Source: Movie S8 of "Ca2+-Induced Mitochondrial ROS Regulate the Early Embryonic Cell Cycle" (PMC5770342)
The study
The authors use fluorescent sensors in Xenopus laevis oocytes, eggs and embryos to study calcium and ROS around fertilization or artificial activation, and test where the ROS come from and what they do in early development.

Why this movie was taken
MCUb is a relative of the mitochondrial calcium uniporter (MCU) that acts as a dominant negative, interfering with calcium uptake into mitochondria. The authors overexpress it by injecting X. tropicalis mcub RNA. This movie checks calcium in such oocytes after laser wounding, which is used in place of pricking to activate them. Left panel, "Control"; right panel, "MCUb"; one oocyte each. The oocytes are presumably matured with progesterone and the greyscale signal is presumably R-GECO, a calcium sensor that is brighter when calcium rises, as in the paper's other calcium movies; this movie's own caption does not say. No clock or scale bar is visible; the frame interval is not given.

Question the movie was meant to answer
How does the calcium signal behave over time and space after laser wounding in a control oocyte and in one overexpressing mcub?

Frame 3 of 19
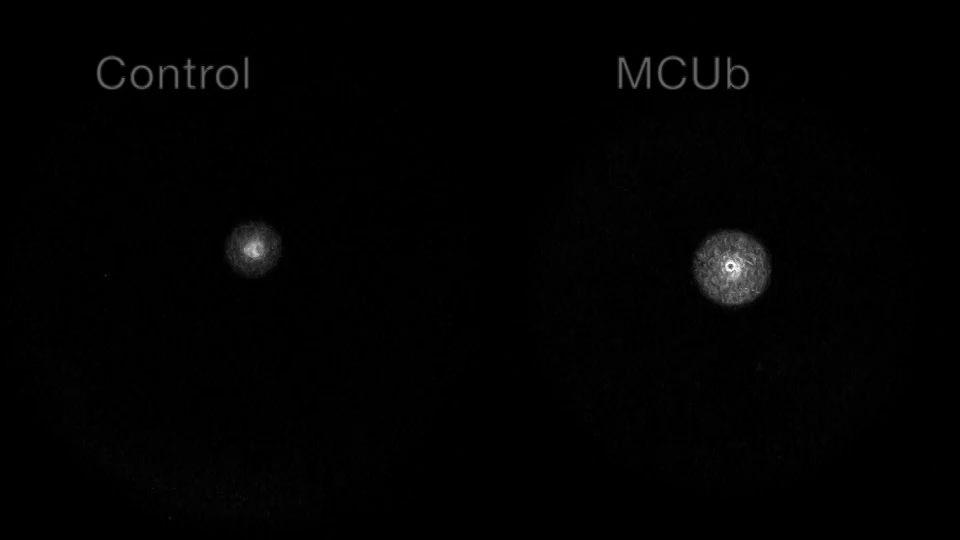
Both oocytes have just been wounded: calcium was at its dark resting level everywhere in the first frames and has now risen around each injury, while the rest of the cell stays at rest. A mature Xenopus oocyte waits in metaphase II with calcium stored in its endoplasmic reticulum. In such cells, calcium entering through a membrane breach can make IP3 receptors release stored calcium, and each region triggers the next, so a wave crosses the egg, as at fertilization, and releases the arrest. Mitochondria normally take up some of this calcium through MCU. MCUb should reduce that uptake, so the movie asks whether the cytosolic wave itself still starts and spreads.

In the control, the presumed R-GECO signal is strongest at the wound and fades into a small disc. The MCUb oocyte has a wider, brighter disc with a fairly sharp edge, which would suit a regenerative front, though a single frame cannot separate that from calcium spreading out of the wound. Its dark central spot, ringed by high calcium, is probably the wound itself, where sensor was lost or bleached. MCUb therefore does not prevent the initial rise. The MCUb oocyte was already about twice as bright as the control before wounding, so part of its brightness probably comes from more sensor or less screening pigment, although higher resting calcium is possible. The size difference could reflect wound timing or severity as easily as MCUb, with one oocyte each.

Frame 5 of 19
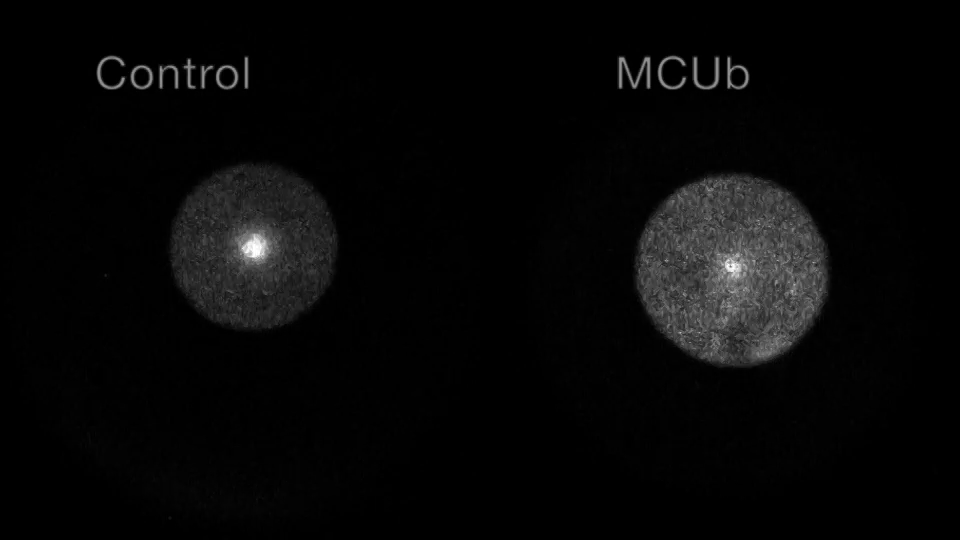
Calcium is now crossing both oocytes as a regenerative wave. In each, a nearly circular region of raised calcium has spread from the wound, with a sharp edge and a fairly even signal behind it, while the cytoplasm ahead stays at rest. Calcium simply diffusing from the breach should fade with distance and slow down; an even plateau instead suggests that each newly reached patch of endoplasmic reticulum releases its own store, probably through IP3 receptors. In the same study, a wounded oocyte overexpressing an IP3 phosphatase shows only a local rise at the wound and no wave, which supports that route.

The control's front has caught up in form, and both fronts advanced by nearly the same distance. If the panels share scale and timing, MCUb's wider disc reflects an earlier start rather than a faster wave. MCUb's plateau is nearly twice as bright as the control's, about the same ratio as between the two resting oocytes, so more sensor or paler pigment is enough to explain it and reduced mitochondrial uptake is not needed.

The wounds remain the brightest sites, especially in the control. Continued calcium entry may contribute, but a mature oocyte with calcium-insensitive mCherry in the same study also develops a bright halo at its wound, so accumulated protein or other fluorescence there is equally possible. MCUb's dark centre has shrunk, perhaps as sensor diffuses back or the wound closes.

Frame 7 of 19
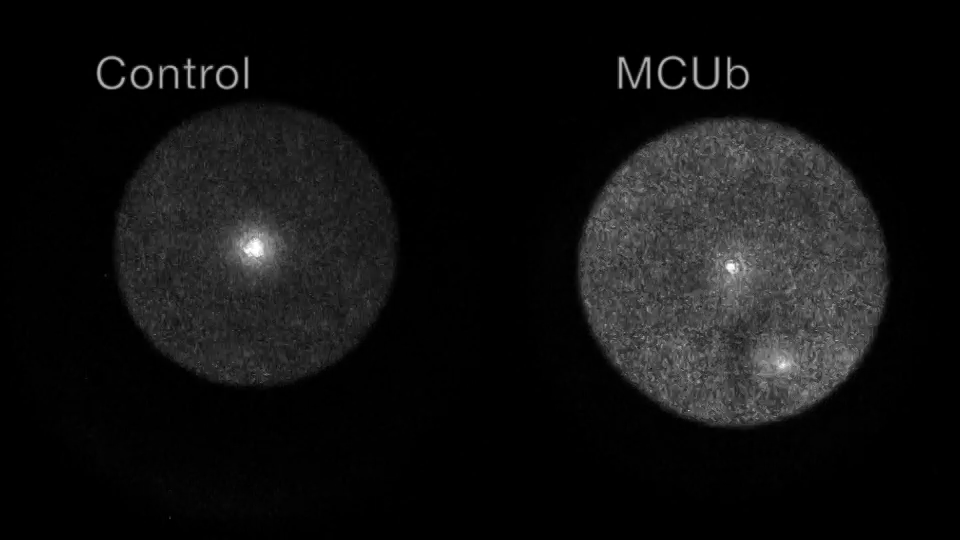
The calcium wave keeps spreading through both oocytes at matching speed. Each front stays sharp and nearly circular around its wound, and both moved outward by about the same distance again, so the MCUb oocyte keeps only its small lead, worth about a quarter of one interval's advance. That strengthens the case for an earlier start rather than a faster wave. Calcium behind the fronts remains raised back to the wound, with no clear recovery, as expected if stores keep releasing or clearance is slow. MCUb's plateau is still about twice the control's, the same proportion as at rest.

The MCUb oocyte now shows a second bright spot away from its wound, beside a darker patch. The front was just reaching this region in the previous frame. The spot and the darker patch were already faintly visible at rest, before the wave arrived, with the spot's core nearly three times brighter than its surroundings, much as it is now. The wave has therefore revealed a place where sensor is richer or pigment thinner, and it need not release more calcium. The spot has not deformed the front, so it is not starting another wave. It may be the maturation spot, a white spot that appears at the top of the animal hemisphere after maturation [PMC4354630], or an injection site. Similar spots appear in other mature oocytes of this study that carry no MCUb, so it is not a sign of MCUb.

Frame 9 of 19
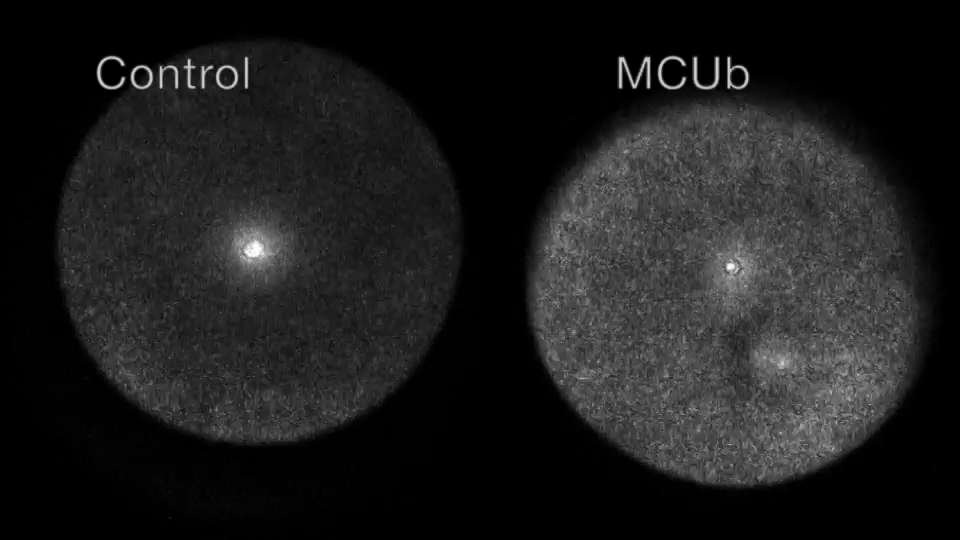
The wave has now taken over most of the visible surface of both oocytes. The control's front advances about as far as in earlier intervals and stays sharp and circular except at its upper edge, which is nearing the rim, so release remains self-sustaining far from the wound. MCUb's front advances by a similar distance on its lower side but much less on its upper and right sides, where its edge turns soft. It has reached the rim of the oocyte there, as outlined by the faint resting signal, where the surface curves away and leaves focus. The control disc is now slightly larger, but that is not evidence that MCUb slows the wave, because the MCUb oocyte shows a smaller face.

In both cells, calcium stays raised behind the front, and the inner cytoplasm has lost little or none of its signal. The signal is stronger toward parts of the periphery, notably the control's lower side. That side was already brighter at rest, before the wave reached it, so paler pigment or more sensor there is the likeliest reason, rather than recovery further in. MCUb's second spot stays in place and its bright core looks slightly weaker, with no new front around it, which further argues against a second wave origin.

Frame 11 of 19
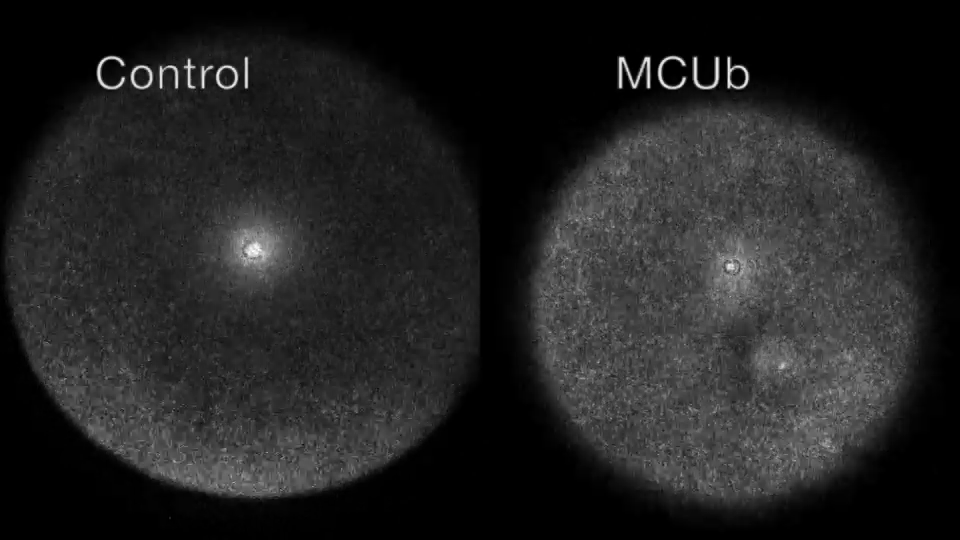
The calcium wave has now probably covered the whole visible face of the MCUb oocyte, while the control wave is still running. MCUb's raised region has lost its sharp edge all round and barely grown except at its lower margin, as expected once the front passes over the rim. MCUb therefore does not stop release from propagating across this surface. The control front again advances at its earlier pace at its lower and left margins, where it is still crisp; its upper edge has softened, probably at the rim, and the right edge is cut off by the panel.

Behind the control front, the brightest zone lies toward the lower margin because the wave has now entered the part of the oocyte that was already brightest at rest. The cytoplasm further in has hardly changed since the front passed, losing at most about a tenth just behind it, so calcium shows no clear recovery there; the gradient more likely maps pigment or sensor. MCUb's signal is more even and perhaps slightly weaker than before. Both wounds stay locally bright, which could be continued entry or fluorescence gathering at the injury. MCUb's second spot persists without launching a wave.

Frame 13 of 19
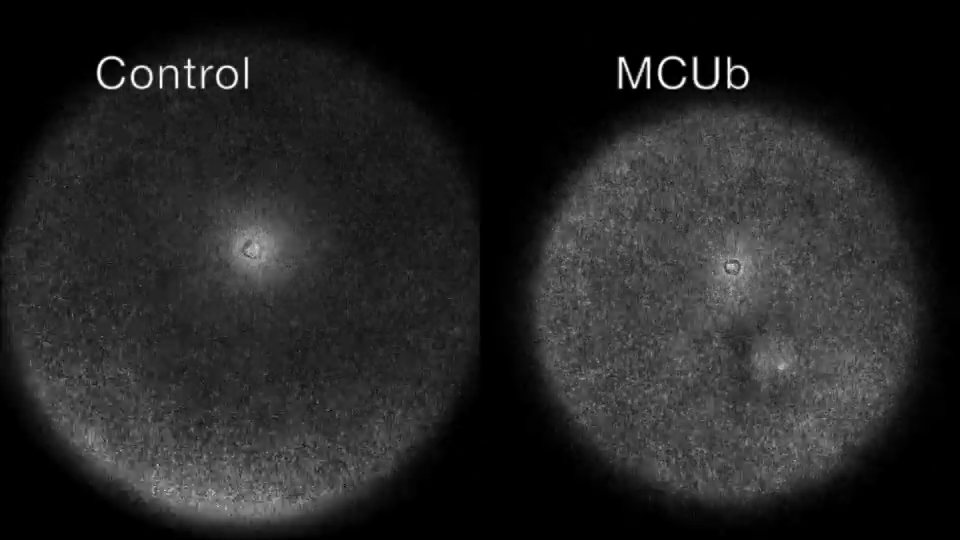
The control's calcium wave has now probably covered its visible face too, later than MCUb's. Most of that delay comes from distance: the control shows a larger face, with its lower rim further from the wound, and its slightly later start adds only a little. Its lower and left margins have lost their crisp edge, as MCUb's did when the front passed over the curved rim, and the lower margin moved outward once more. Both oocytes have therefore carried a wave from the wound across the whole surface in view; the far side cannot be seen.

In the control, the strongest signal again lies near the lower margin, and the cytoplasm further in stays dimmer. This matches the pattern at rest, and the inner signal has held steady or risen slightly since the previous frame, so it does not show recovery behind the front. MCUb's signal remains raised and nearly even, with no clear recovery either. Calcium is therefore staying high in both cells over this period.

The control wound's core has dimmed by about a quarter while its halo has widened, perhaps as entry slows and calcium spreads away. The mCherry oocyte's halo widens in a similar way, so movement of sensor or other fluorescence to the wound is an alternative, and sensor loss could dim the core. MCUb's second spot persists without a new wave.

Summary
A mature Xenopus oocyte stores calcium in its endoplasmic reticulum. A membrane wound admits calcium, which can trigger release from neighbouring stores, probably through IP3 receptors, and so start a wave like that of fertilization. Mitochondria normally take up some of this calcium through MCU, which MCUb should impair.

Before wounding, both oocytes were dark, the MCUb oocyte about twice as bright as the control. At frame 3, both had calcium raised only around the wound, over a wider disc with MCUb. From frame 5, sharp, nearly circular fronts crossed both cells, advancing by almost identical distances per interval, as self-sustaining release would. MCUb's front reached the visible rim around frames 9 to 11, and that of the larger-looking control by frame 13. The far sides were never visible. Calcium stayed raised in both through frame 19, the end of the movie, changing on average by no more than about a tenth after frame 13. The control's dim centre and bright lower margin match its resting pattern. The wound cores faded and left a dark ring or centre. A second bright spot in the MCUb oocyte, faintly visible before the wave, started no wave of its own.

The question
Laser wounding started a calcium wave at the wound in both oocytes, and each wave crossed the visible surface at similar speed (frames 3 to 11, with coverage complete by frame 13). The movie clearly shows that overexpressing mcub did not abolish or visibly slow the wave in this oocyte, if the panels share scale and timing. MCUb's early lead stayed constant, at about a quarter of one interval's advance, which fits earlier wounding. Its brighter plateau is in proportion to its brighter resting signal, so sensor level or pigment is enough to explain it. The movie answers only partly whether calcium was otherwise normal: recovery to rest was not seen in either cell. With one oocyte each, no clock and no mitochondrial or ROS readout, small effects of MCUb, and its action on mitochondria, remain untested here.

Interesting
The signal stays high in both oocytes to the end, whereas other mature R-GECO oocytes in the study, including untreated ones, lose roughly 40% or more of their signal after the wave. In fertilized Xenopus eggs calcium returns to its starting level within about 20 minutes [PMC4227238]. This movie may simply cover less time, or clearance may be slow in this batch; since the control behaves alike, MCUb is not the cause. Confidence is low without a clock. A ratiometric sensor in many oocytes, followed to recovery, would test whether MCUb slows clearance.

Both wounds stay locally bright after the wave passes, and by frame 13 each has a dark ring at its core. Continued entry during repair is plausible, but a mature oocyte carrying calcium-insensitive mCherry also gains a bright halo around a dark wound, so fluorescence can gather there without calcium. In other wounded Xenopus oocytes and embryos, F-actin and myosin-2 form a ring that closes around the wound [PMC10918254], but bleaching or displaced cortex could explain this one; confidence is low. Actin and membrane probes, co-injected calcium-insensitive dye, and external calcium lowered after wounding would help.

MCUb's second spot has nearly the same contrast with its surroundings before and after the wave, so it marks more sensor or less pigment and not necessarily extra release, with fairly high confidence. Similar spots occur in oocytes without MCUb. Its identity is a guess, perhaps the maturation spot or an injection site. DNA staining and a calcium-insensitive co-injected dye would distinguish these.

